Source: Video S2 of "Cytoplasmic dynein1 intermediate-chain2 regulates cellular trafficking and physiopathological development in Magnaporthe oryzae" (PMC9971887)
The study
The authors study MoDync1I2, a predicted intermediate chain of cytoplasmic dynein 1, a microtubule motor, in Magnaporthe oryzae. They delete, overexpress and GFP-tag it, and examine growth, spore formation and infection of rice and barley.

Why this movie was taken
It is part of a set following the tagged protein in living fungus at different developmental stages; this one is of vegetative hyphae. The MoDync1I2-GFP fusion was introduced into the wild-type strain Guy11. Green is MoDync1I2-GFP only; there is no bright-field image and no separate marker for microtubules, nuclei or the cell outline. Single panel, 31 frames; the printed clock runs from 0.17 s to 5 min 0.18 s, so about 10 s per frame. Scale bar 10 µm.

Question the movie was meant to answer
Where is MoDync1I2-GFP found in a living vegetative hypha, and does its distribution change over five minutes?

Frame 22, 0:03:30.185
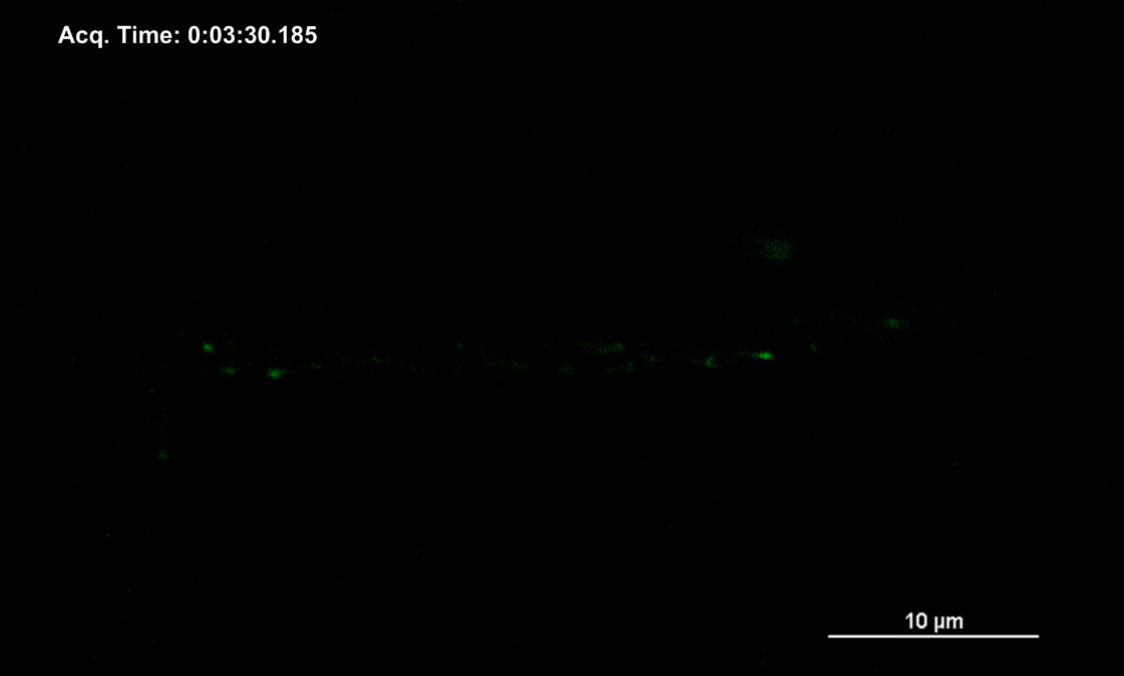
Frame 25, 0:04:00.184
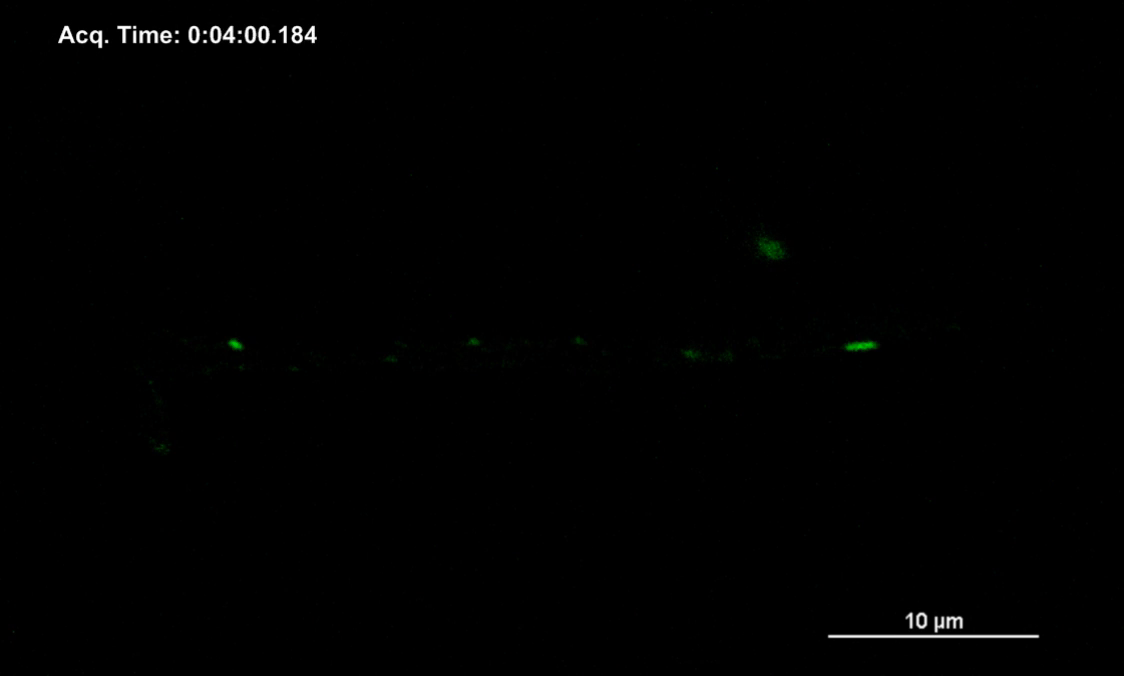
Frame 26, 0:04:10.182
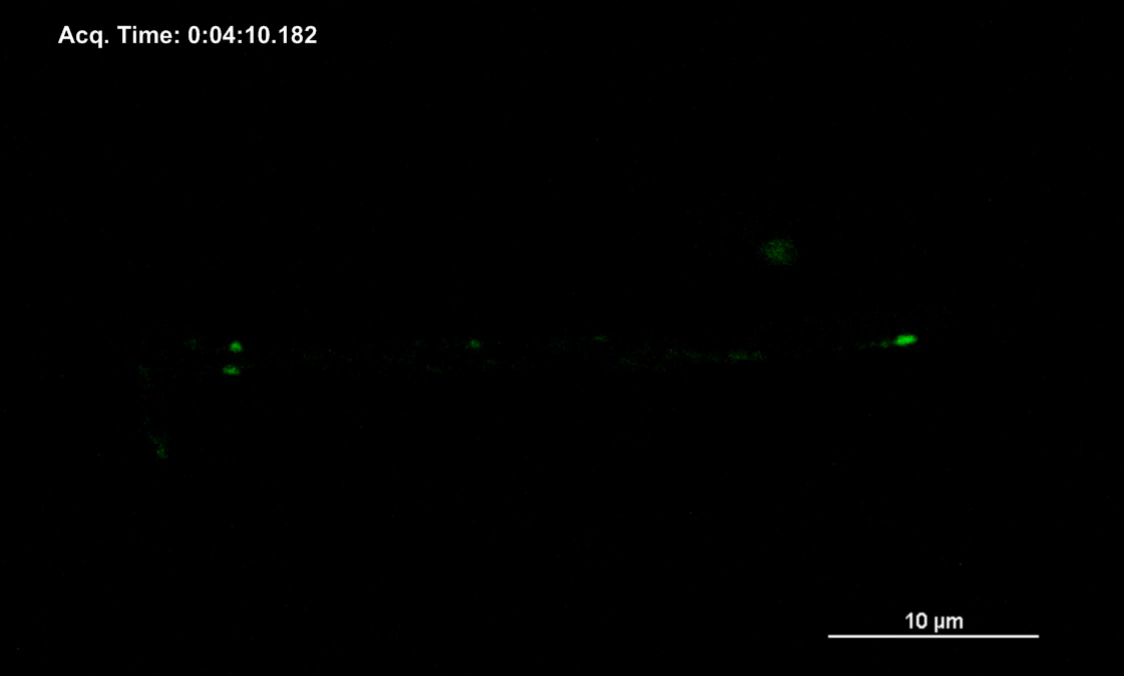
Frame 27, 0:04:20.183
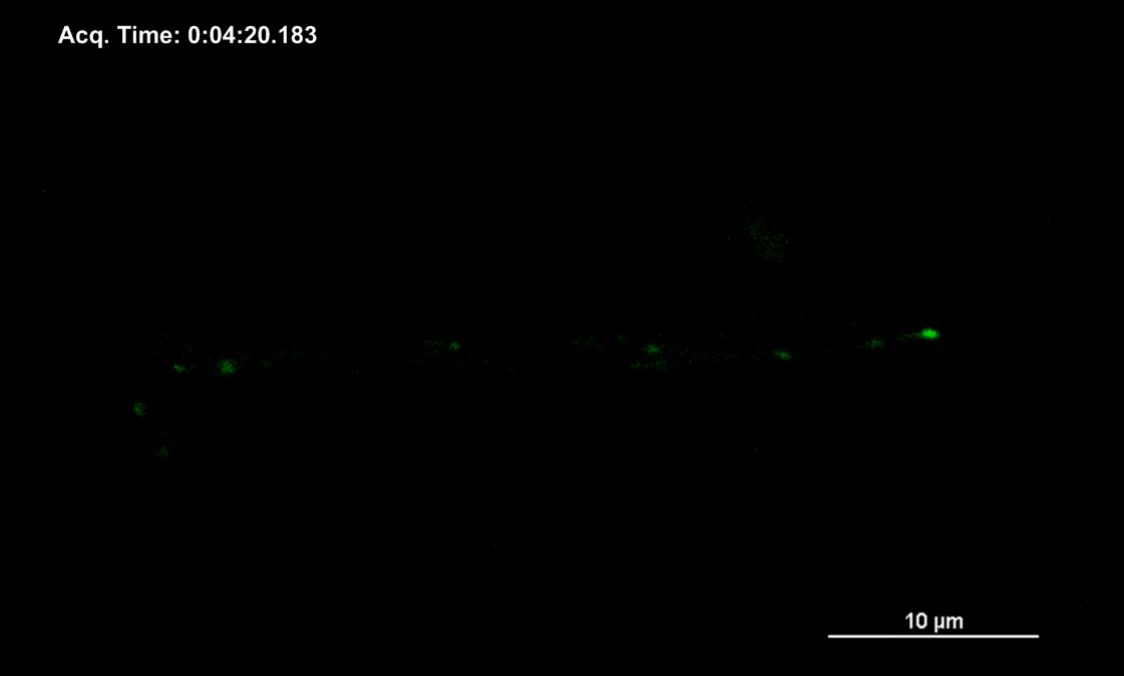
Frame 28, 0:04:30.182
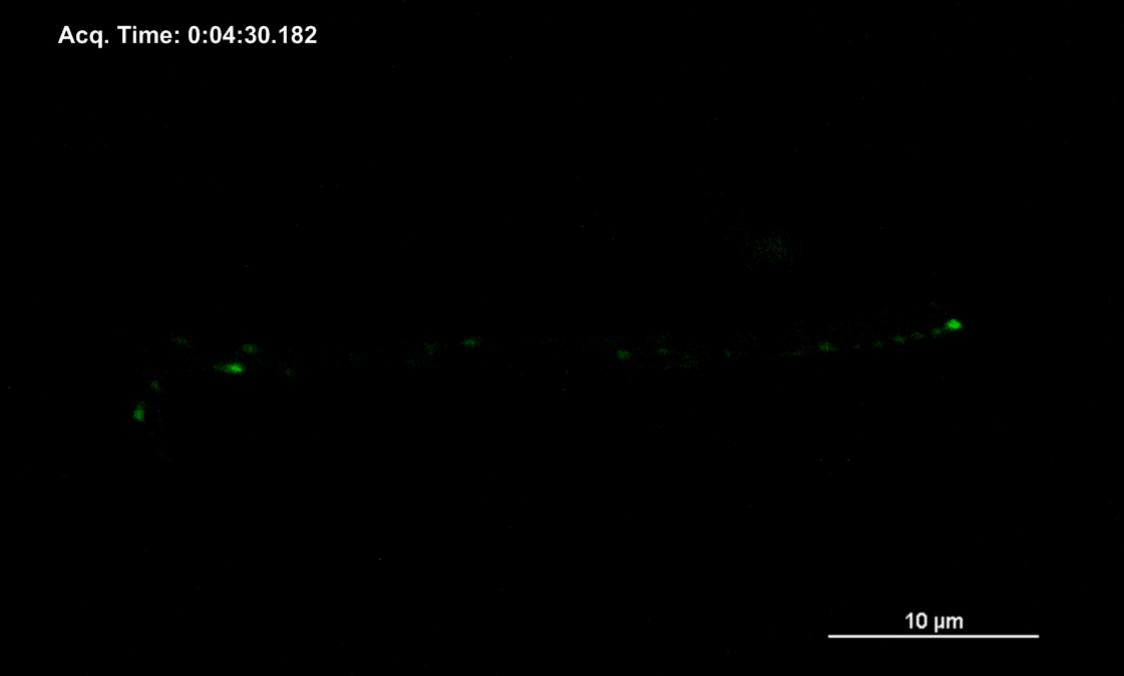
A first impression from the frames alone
Paired septal foci sit at opposite flanks of the cross-wall, and the pair gains and loses its members one at a time. Seen: at 3:50 and 4:10 two compact spots lie at the same axial position, about 1.2 µm apart across the hypha. At 4:00 one nearly vanishes, at 4:10 it is back within about half a micrometre of its old place, and at 4:20 the other is gone while this one persists. One comet from each compartment seems to feed the pair. Known: septal pores in Aspergillus can organise microtubules, and EB1 accumulates at septa in Neurospora. Inference: a pore-centred site would predict signal in the middle of the septum, whereas paired flank signal suggests plus-end capture or a dynein anchor at the septum rim. A septal ring cut by the optical section would also look like two dots, but a uniform ring does not readily explain one dot dropping out while the other stays.

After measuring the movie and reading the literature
Dynein spots stop at one fungal cross-wall
In one hypha of the rice blast fungus, bright dots of a tagged dynein subunit move along the cell edges to a cross-wall, and in 3 of 31 pictures two dots face each other there, with no sign that the two sides are linked and with a small focus shift not excluded for one of the disappearances.

Two limits first. This is one septum in one hypha, and the tests that would settle the mechanism (z-stacks, a microtubule or EB1 marker, more septa) cannot be run on these files. The dropout at 4:00 also coincides with the largest DIC frame-to-frame change and the brightest moment of an out-of-focus neighbouring tip, and the lower spot's signal correlates with DIC sharpness (rho 0.50, not detrended). Focus may have contributed.

The spots themselves are real. The merge movie is the same recording with DIC and places a cross-wall at their position. In 3 of 31 frames two bright spots face each other there, 1.15-1.20 µm apart. From 3:50 to 4:00 the lower falls from 7051 to 632 while the upper rises from 9885 to 13636; at 4:10 the lower is back about 0.1 µm away; at 4:20 the upper is gone.

The wider movie makes this less special. Spots run along both edges of the hypha. Three fitted tracks approach the septum, two from the tip side and one from behind, at 0.05-0.09 µm/s, and the septum is the brightest place in the time average. The two sides are bright together in 5 frames, where 5.2 are expected, and do not correlate. The share of signal in the middle third, 0.23, is within the range at other positions, 0.07-0.41. Some measurements do not fit: one spot moves away from the septum at 4:40-4:50, one approaching track fades before a bright stop, the lower spot is already present before the tip-side comet arrives, and faint mid-width peaks occur in six frames.

My reading is that cortical comets end where they meet the cross-wall, each with its own lifetime. Plus-end identity and stopping versus capture are inferred or untested.

In one conidium, both septa have a bright centre that varies less (CV 0.25 and 0.14, with a decline over time) than the flanks (0.51-0.53 and 0.68-1.2). A central pool and transient flank spots can therefore occur at one septum, though this is a different cell type.

Passages found in the source paper do not mention septa. Fig. 2A shows one unannotated spot at another hyphal septum, reaching the middle and without a partner, which does not support pairing. Neurospora EB1 comets and persistent septal-pore signal are published. What remains new is a dynein subunit at the flanks of a rice blast septum, coming and going; I did not find that in the searches made, in an incomplete collection.

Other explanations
1) Specific capture or dynein anchor at the septum rim (first reader), 0.18. For: return within about 0.1 µm, enrichment over the shaft, pairs not found at x 275-700. Against: flank bias is no stronger than elsewhere; peaks at mid-width (y 357-362) in f2, 5, 9, 10, 15, 18; Fig. 2A shows one streak reaching the middle. Tests needed (z-stack, septin/actin and EB1 markers, many septa) cannot be run.
2) Optical section of a dynein ring, or spots at different depths, with focus change, 0.18. For: f25 coincides with the largest DIC change, a small sharpness dip and the brightest neighbouring tip; lower signal correlates with sharpness (rho 0.50). Against: upper rises 38% while lower falls 91%; the sides do not vary together; the rest of the hypha is steady (21.9k, 24.2k, 21.8k). A tilted ring is not excluded without z.
3) Pore-centred MTOC or minus-end dynein pool at this septum, 0.07. For: central foci at both septa of a conidium, faint mid-width peaks here, the outgoing spot at f29-30. Against: the three fitted tracks come in.
4) Noise, compression or splicing, 0.02: signals far above background, even clock, same dots in mmc2.

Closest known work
Nearest: PMC3741187 (opened, passages). Neurospora EB1 homologue MTB-3-GFP makes cortical comets moving both ways and accumulates persistently at the septal pore and in septal rings where microtubules are trapped. Same: a plus-end protein enriched at hyphal septa. Different: EB1, not dynein; pore-centred and persistent, not intermittent flank spots. Left as new: a dynein subunit in M. oryzae, with spots at the two flanks of one septum coming and going.
PMC6065395 (opened, passages): Aspergillus dynein and dynactin comets near the hyphal tip at dynamic plus ends; no septal dynein in the passages returned. PMC10932144 (opened, passages): M. oryzae EB1 homologue Mal3; no septal comets in the passages returned. PMC10823093 (abstract only): septal pore as MTOC in Aspergillus, not recognised in Neurospora. PMC6478894 (abstract only): M. oryzae CK2 at septal pores.

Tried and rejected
Linked pair: not supported (5 frames against 5.2 expected), but power is low. Flank specificity by middle-third share: no difference from the rest of the hypha. Global dimming as cause of the f25 dropout: rejected. Focus as cause: not rejected. Neighbouring-tip signal correlates with one DIC proxy (rho 0.52, p 0.003) but not with upper or lower spots (rho 0.10, -0.01). First neighbouring-tip box was misplaced and redone; first kymograph rows missed the hypha and were redone. Which face of the septum each spot lies on is not resolved. Whether absence of pairs at x 275-700 exceeds what lower spot density predicts was not tested.

